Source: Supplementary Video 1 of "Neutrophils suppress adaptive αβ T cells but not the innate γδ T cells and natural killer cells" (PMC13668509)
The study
The authors coculture neutrophils from healthy human donors with different lymphocyte subsets and test whether neutrophil suppressive activity (called PMN-MDSC activity) differs between subsets.

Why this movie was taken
It was made to view cell-cell contact between neutrophils and CD4+ or CD8+ T cells. T cells carry a lipid-intercalating membrane dye (DiD or DiO): CD4+ cells are magenta, CD8+ cells green. Neutrophils are loaded with CellTrace calcein red-orange (called orange in the caption, red to orange on screen). The grey background appears to be transmitted light. T cells and neutrophils were mixed 1:2 in a chambered slide at 37 °C, with anti-CD3/anti-CD28 antibodies to stimulate T cells and TNFα to stimulate neutrophils. Single-panel confocal movie, one frame every 56 s; the printed clock (min:s) runs from 00:00 to 359:20, about 6 h, although the methods say four hours. Scale bar 20 µm. No unstimulated control is shown.

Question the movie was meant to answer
How do stimulated neutrophils interact with CD4+ and CD8+ T cells over time, and what happens to the labelled T cell membrane?

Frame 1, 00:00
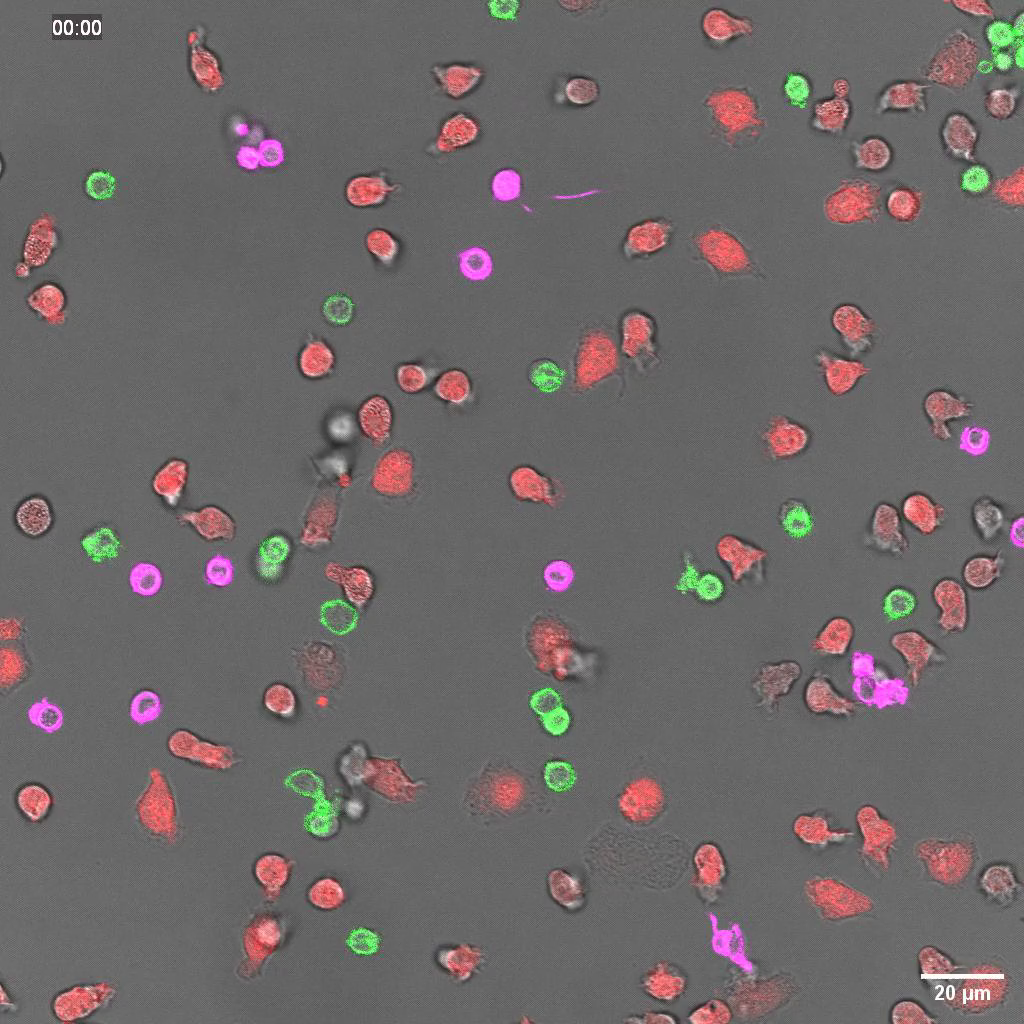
Activated human neutrophils share a surface with T cells, and the experiment asks whether contact between them changes the T cells' membrane. Neutrophils crawl by pushing actin-rich protrusions forward and contracting the rear, and TNFα primes their adhesion, degranulation and oxidant release. Anti-CD3/anti-CD28 supplies the T cells' activating signals. In other systems, neutrophils can restrain T cells through oxidants, arginase and close contact, and can bite off pieces of membrane (trogocytosis). DiD (CD4+) and DiO (CD8+) mark lipid, so labelled material inside or on a neutrophil would suggest transfer, while calcein reports neutrophils with intact membranes.

At the start, the neutrophils already look activated: many are polarised, with ruffled fronts or trailing tails, and others have flattened widely. Calcein varies between cells, and one very broad, granular cell has almost none, so it may have leaked its dye or loaded poorly. Most T cells of both subsets are round, with dye outlining the membrane, as expected of small, little-spread lymphocytes. A few are elongated or clumped, and a free DiD-labelled strand lies near one CD4+ cell, probably a membrane tether or shed fragment. Most T cells stand apart from neutrophils, though a few lie close by, and I see no clear T cell dye within a neutrophil. This is a largely pre-contact baseline.

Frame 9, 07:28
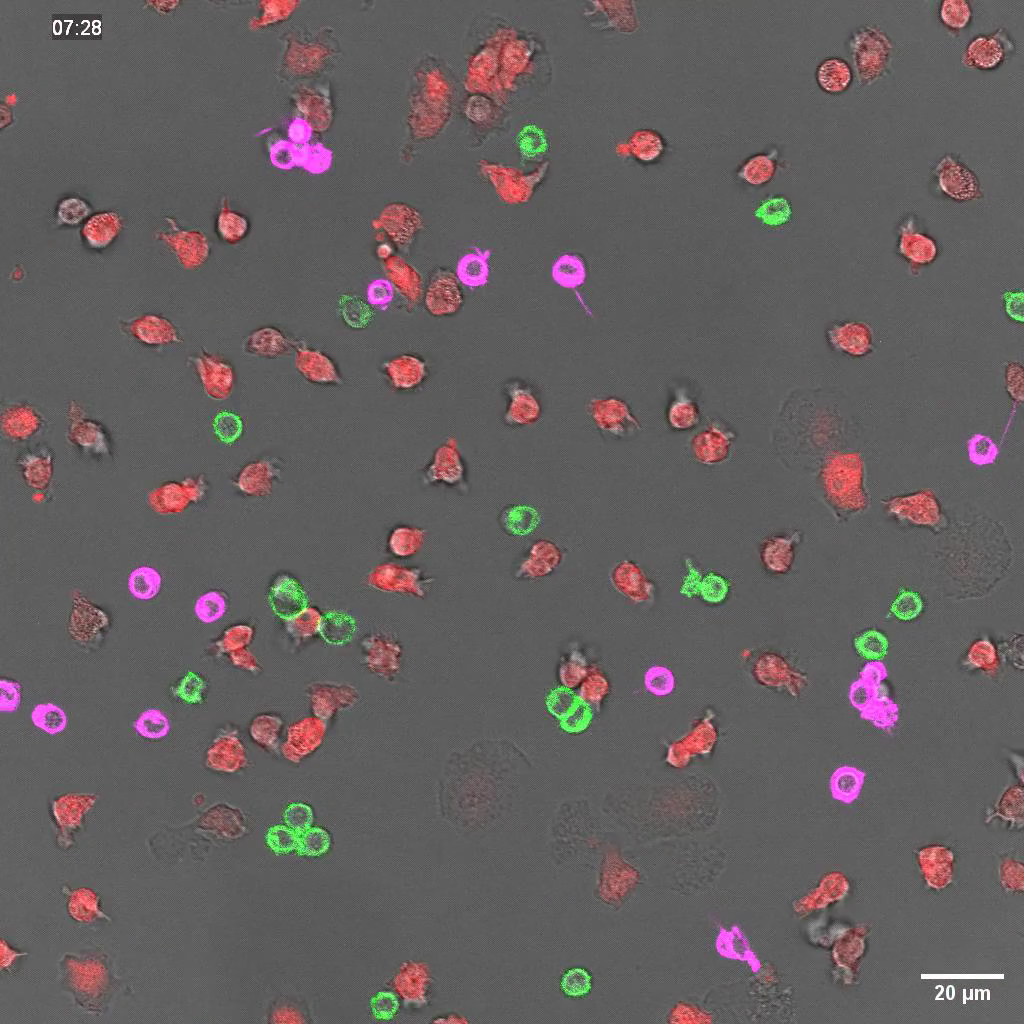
Neutrophils do most of the searching here. TNFα-primed and motile, they rearrange almost completely within a minute, while most CD4+ cells stay within about a cell diameter of where they began. Several CD8+ cells, however, travel 30-45 µm in a shared direction, so gentle drift, perhaps with crawling, also brings cells together. Now one neutrophil is wedged between two CD8+ cells, two press against a CD8+ pair, and others touch CD4+ cells. Most encounters probably amount to brief probing by adhesion receptors.

The strand that first looked free was continuous with its CD4+ cell at about 2 min, so it is a membrane tether. One CD4+ cell still trails such a thread, and another stretches one toward a neutrophil. Neutrophil pulling could draw these out, but adhesion to the glass could too. I still see no convincing T cell dye inside neutrophils; overlap at the CD8+ contact edge fits close apposition.

More neutrophils have spread into thin, faint sheets, some with calcein at the centre, so thinning may explain the dimness that I earlier attributed to leakage or poor loading.

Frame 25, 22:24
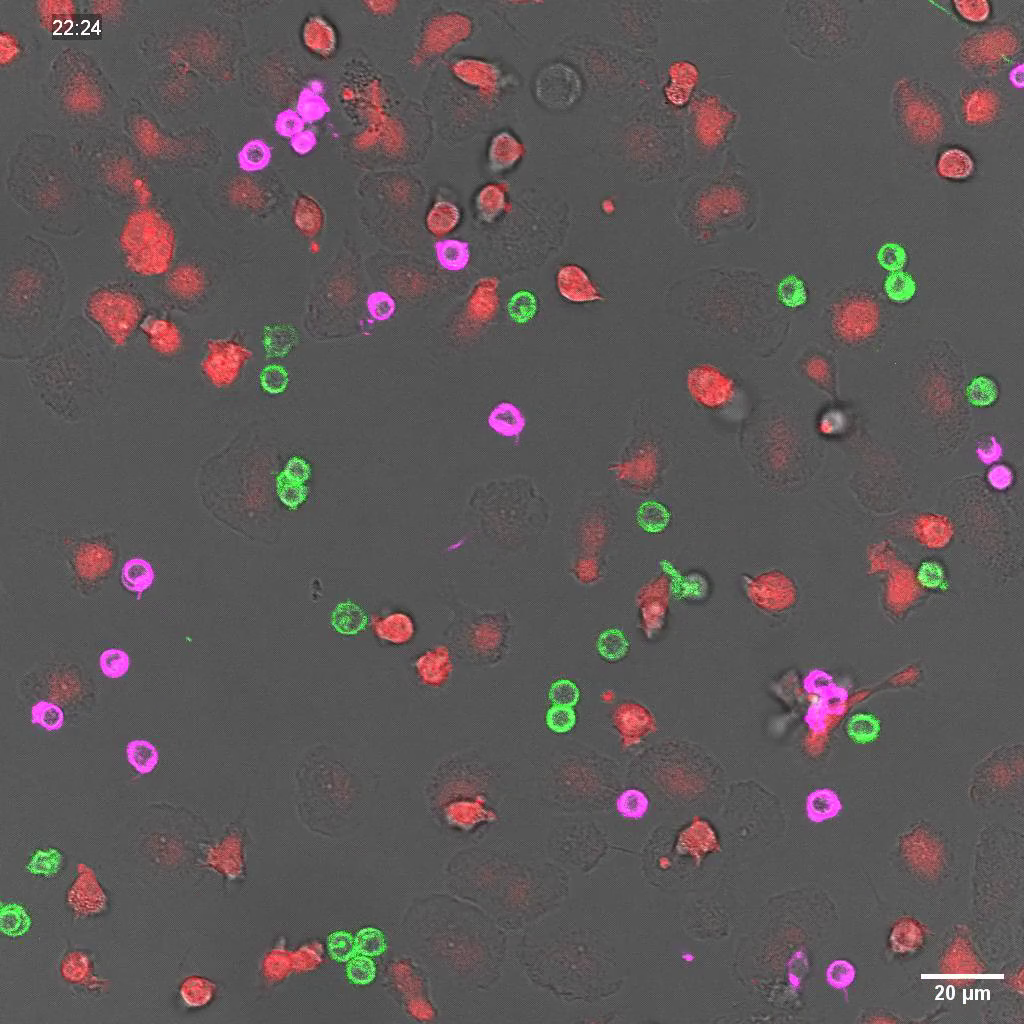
The TNFα-primed neutrophils are switching from crawling to firm spreading. Many compact, polarised cells have become broad, thin sheets with calcein concentrated centrally, though others remain motile. In other work, TNFα drives this adherent state after a lag through β2 integrins, and adhesion in turn promotes the oxidative burst. Spreading probably reduces searching but enlarges the membrane that T cells can touch.

At one CD4+ cluster, neutrophils keep coming back. They already touched it in the first 4 min, had left by 7 min, returned by about 11 min, and by 18 min one was drawn out along it with a long process. Chemoattractants could recruit them, but chance capture is possible. One isolated CD4+ cell has also kept a neutrophil against it for most of the time since about 13 min.

CD4+ cells are also leaving membrane behind. One trailed a DiD strand that broke up, and a free piece now lies away from it; specks lie over a spread neutrophil beside another. A once-bright, elongated CD4+ cell is now a small, dim profile over a neutrophil sheet, through membrane loss, uptake or defocus. Most T cells keep intact outlines, and internalisation remains unproven.

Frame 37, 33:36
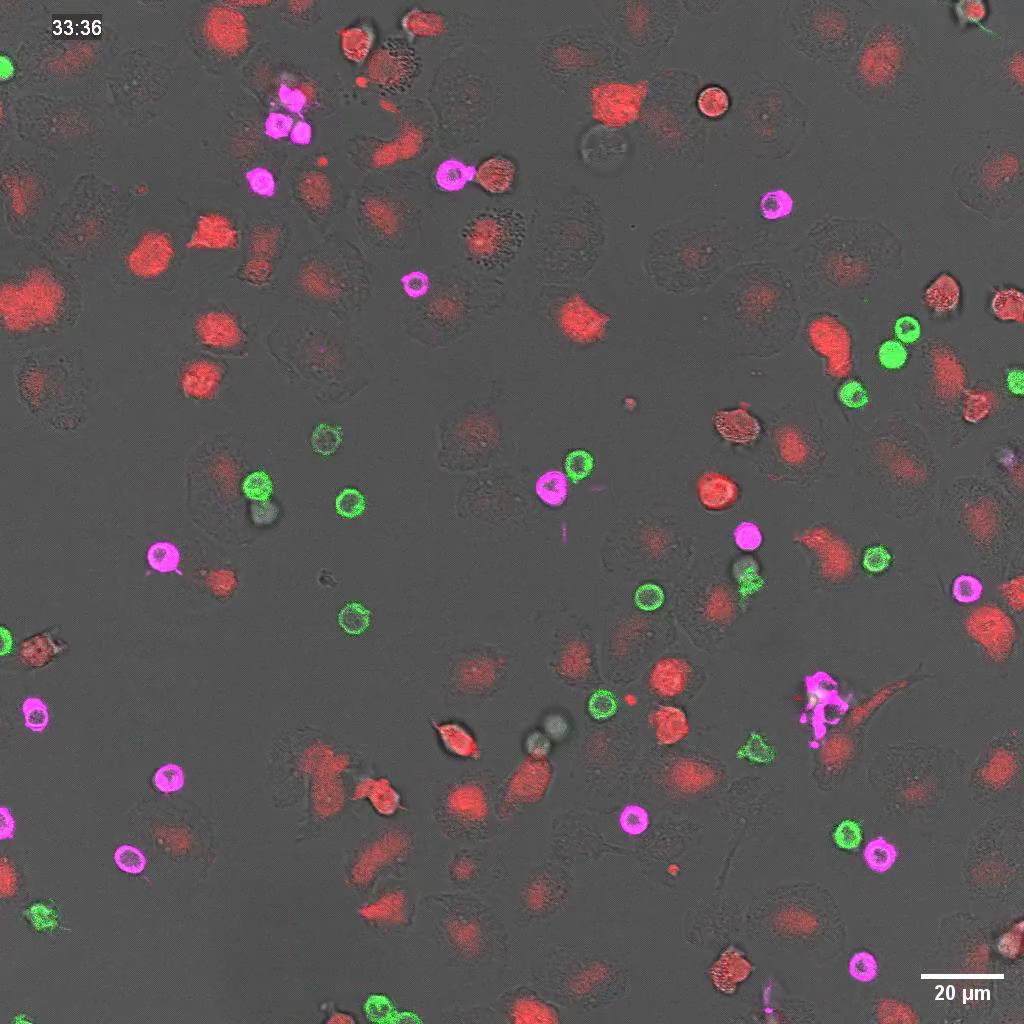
A neutrophil now seems able to pull a CD4+ cell by its membrane. One isolated CD4+ cell had a neutrophil against it for most of the time from about 13 min, and a second joined by 24 min. From about 22 to 31 min the T cell moved nearly 30 µm toward them while most loose T cells moved the opposite way, and a DiD-rich knob formed at the contact. Movement against the common drift favours adhesion plus neutrophil traction, although a T cell uropod could look similar and I see no bite completed. In the long-lived CD4+ cluster, smooth rings have broken into lobes and beads beside the extended neutrophil, suggesting damage or blebbing.

Several other CD4+ strands point along the shared direction of drift, even far from neutrophils, so adhesion combined with gentle flow explains them better than pulling. They still shed DiD debris that neutrophils could collect; one spread neutrophil shows a faint DiD speck, but its location inside is unproven.

Most CD8+ outlines persist. One CD8+ cell travelled about 40 µm to a CD4+ cell, along the common direction, so drift may have carried it. Neutrophil spreading continues.

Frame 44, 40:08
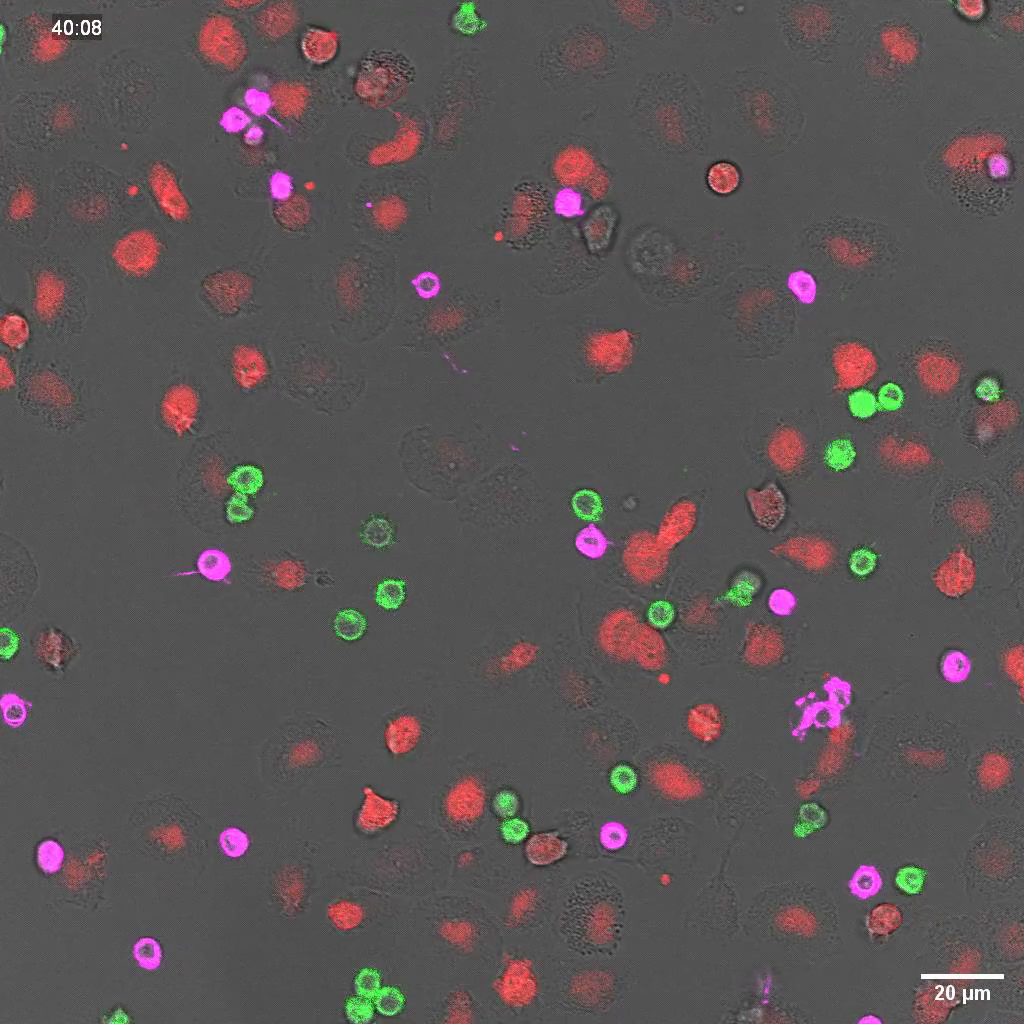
Membrane strands on the CD4+ cells behave like temporary tethers. One CD4+ cell, still beside its CD8+ partner, extended two DiD strands, one over 20 µm long by 35:28. As the cell moved roughly along that longer strand, both shortened, and neither is visible now; retraction under tension is likely, perhaps with some breakage or loss of focus. Another CD4+ cell trails a strand, while a third has left a free fragment. Both long strands pointed into the range of directions in which loose T cells are moving, so gentle flow acting on locally anchored membrane still fits.

The CD4+ cell with the DiD knob has turned and moved nearly 30 µm, alongside its neutrophil, whose calcein now looks much weaker (leakage or a change of focus). A pale floating body and a rounded neutrophil move in a broadly similar direction, so drift probably contributes here. No bite is evident. The broken CD4+ cluster still sheds beads, although its neighbouring neutrophil has withdrawn its long process.

A small, pale-rimmed DiD body has come to lie over a granular, spread neutrophil. This is the best candidate for uptake so far, but it could simply be resting on top.

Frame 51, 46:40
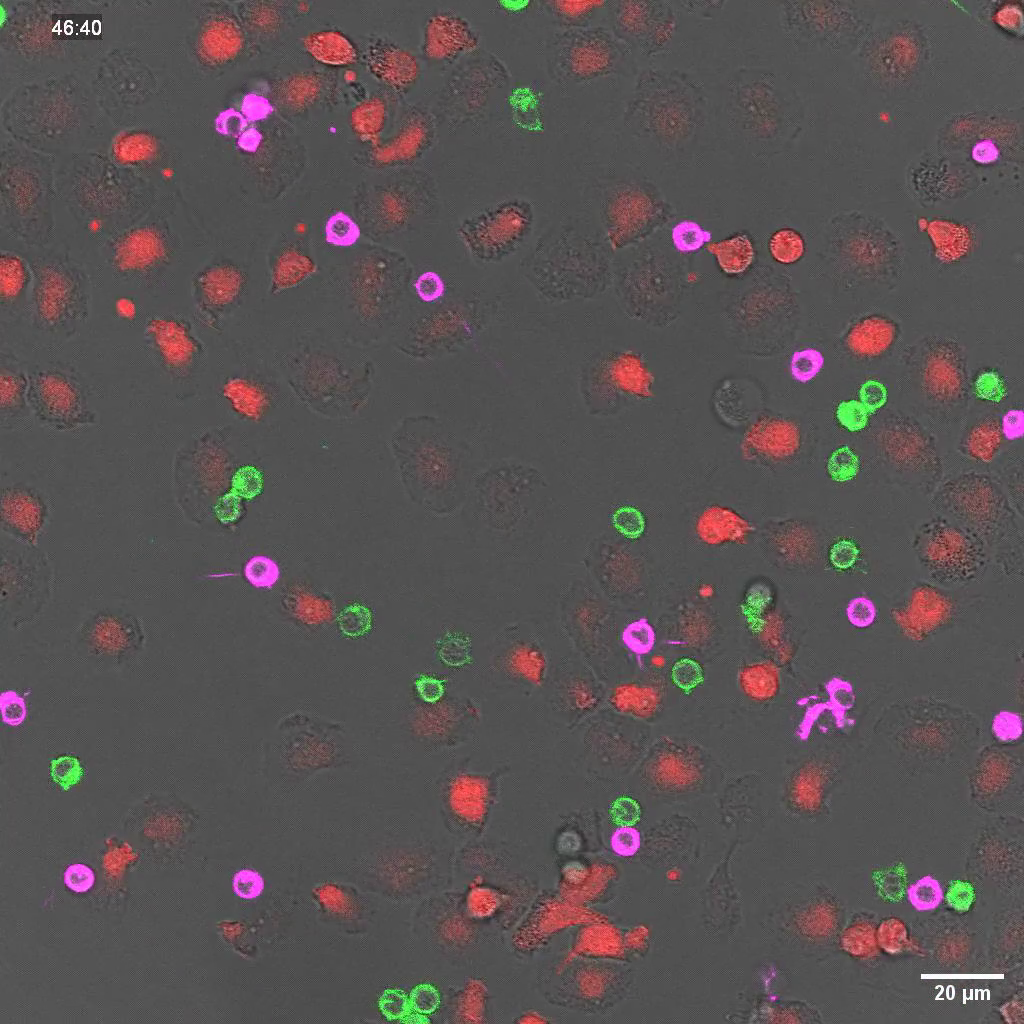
A neutrophil now seems to be towing a living CD4+ cell by its membrane. The CD4+ cell with the DiD knob moved about 30 µm, mostly between 42 and 45 min, behind its crawling neutrophil partner, with the knob still facing it. The pair moved at an angle to the path of other loose cells and of a pale floating body, so drift alone does not explain it, though the T cell could be following. Its outline stays intact, so no bite has visibly completed. The neutrophil's calcein is strong again, so its earlier dimming was focus, not leakage.

Another CD4+ cell left its CD8+ partner and travelled over 20 µm, along the common drift, into a group of neutrophils, where it put out new DiD strands. Elsewhere a strand may be separating from its CD4+ cell, though thin strands also slip out of the focal plane.

Several neutrophils have gathered beside a CD8+ pair; chance crowding or early swarming could do this, and no trigger is visible. That pair's DiO comes and goes, which fits cells lifting out of focus rather than losing membrane.

The uptake candidate is brighter and now about 6 µm across, close to neighbouring CD4+ cells, so it is probably a whole cell that settled on the neutrophil sheet.

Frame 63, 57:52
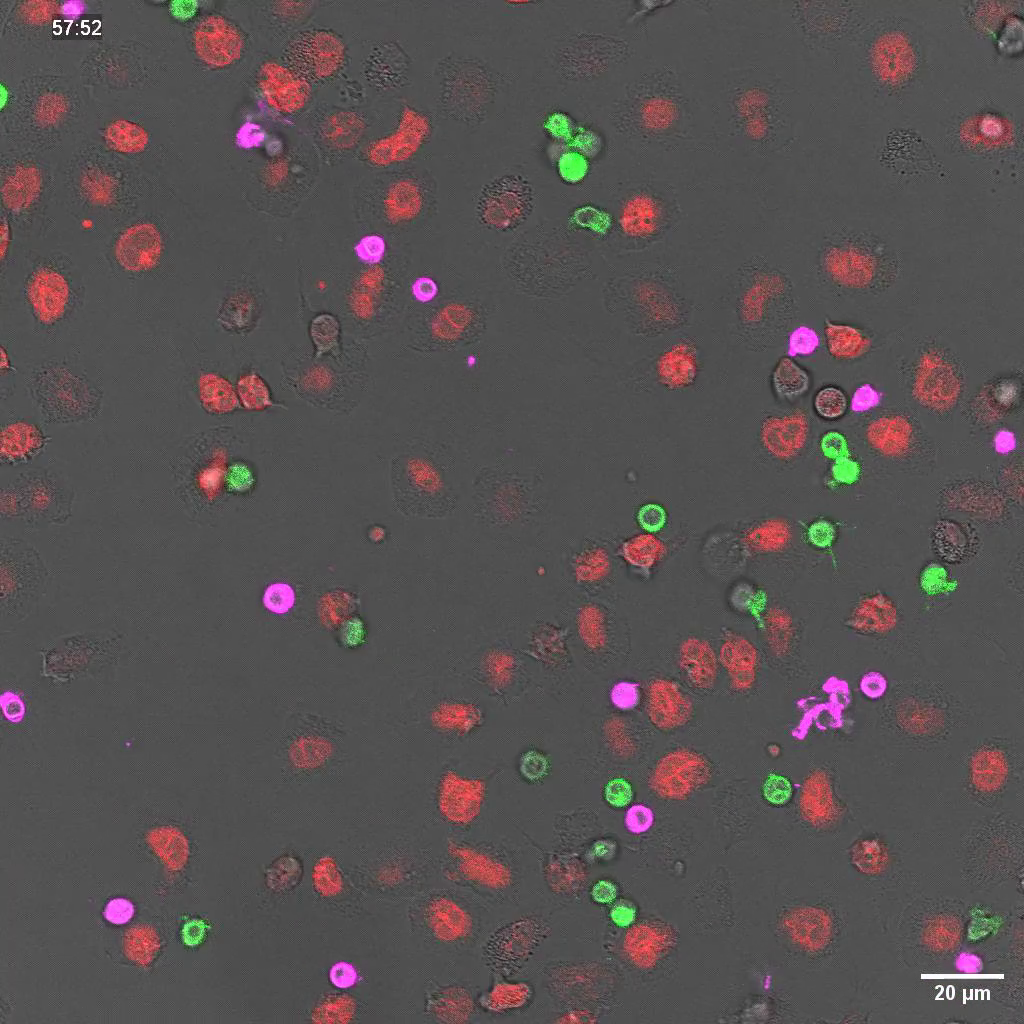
The neutrophil-CD4+ pair stays joined, but drift now probably carries much of its movement. The CD4+ cell travelled almost 40 µm more beside its polarised neutrophil until the group reached another CD4+ cell and a CD8+ pair. After a sharp turn, the pair took the direction shared by loose T cells, a rounded neutrophil just ahead and a pale floating body. The contact is therefore durable, while traction is no longer clearly needed. The DiD outline remains intact, so adhesion has not visibly led to membrane removal.

CD8+ cells are mobile and tethered too. One moved about 35 µm, by drift, crawling or both, and now trails a DiO-rich lobe with specks; a nearly stationary neighbour has put out fine threads. Membrane drawing-out is therefore not confined to CD4+ cells.

The dense neutrophil cluster dispersed within minutes, so transient crowding fits better than swarming.

The uptake candidate is now a pale profile centred on a calcein-bright neutrophil, and a neutrophil has reached the upper CD4+ cluster, where DiD looks frayed. However, focus shifted in this frame, so neither engulfment nor strand loss is established.

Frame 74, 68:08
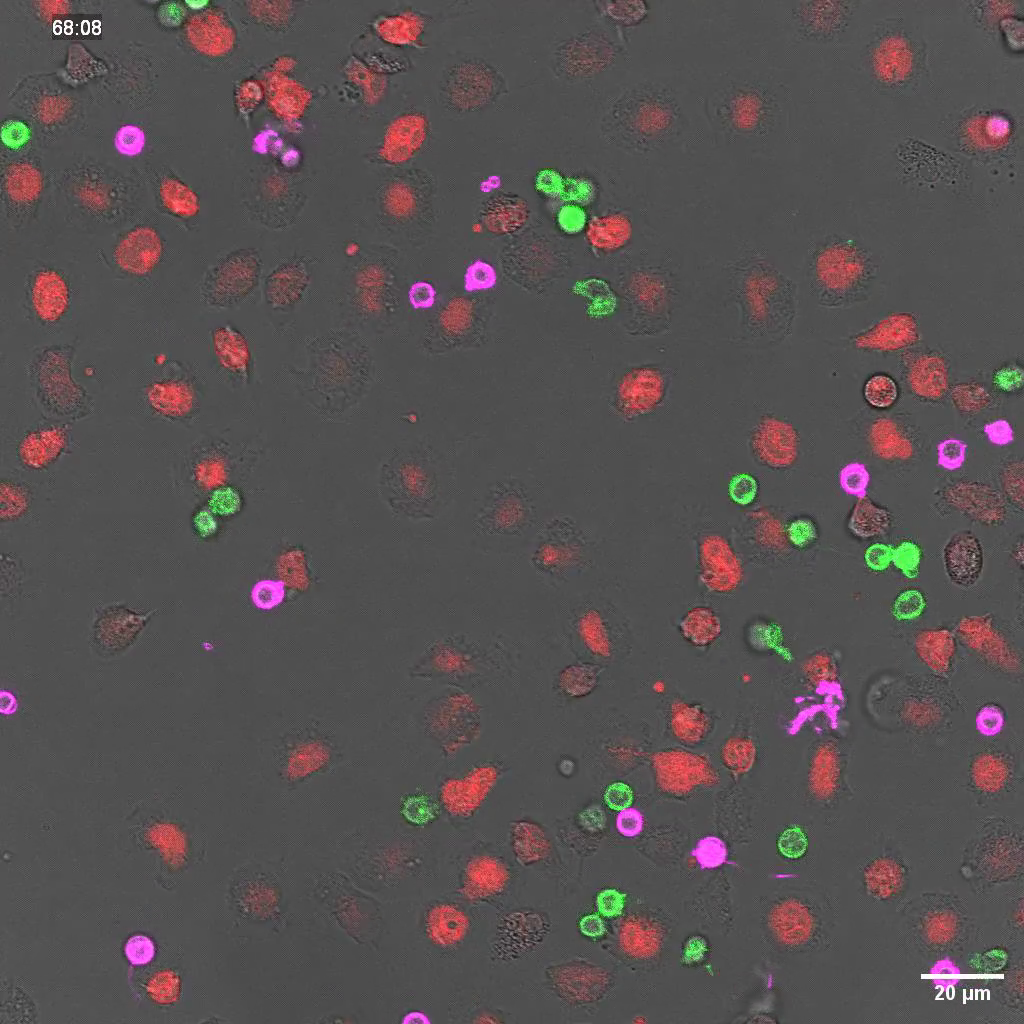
A CD4+ membrane strand seems to swing in and out of the focal plane rather than snap. This rounded cell drew out a DiD strand by 64:24; it looked short at 65:20, was about 25 µm long again at 66:16, and now shows a stub with a separate-looking piece roughly in line with it. Because the strand had already vanished and returned within two minutes, the gap is probably focus, and breakage is not shown. The cell moves roughly in the direction of its strand, which suggests a tether anchored ahead of it or streaming in gentle flow. No neutrophil bite is visible.

The neutrophil-CD4+ pair stayed joined at the knob, lingering until about 63:28, then covering nearly 30 µm. The rounded neutrophil has stopped while the pair moved on, so it was not pulling them. The T cell's outline remains intact.

One CD8+ cell left a neutrophil and moved steadily for about 45 µm. Several T cells shifted in a similar direction, so gentle flow may contribute as much as crawling.

The uptake candidate is bright again over the same neutrophil, so its paleness was focus; stable attachment fits. Neutrophils also touch the broken CD4+ cluster, but its strands persist, with no obvious clearance.

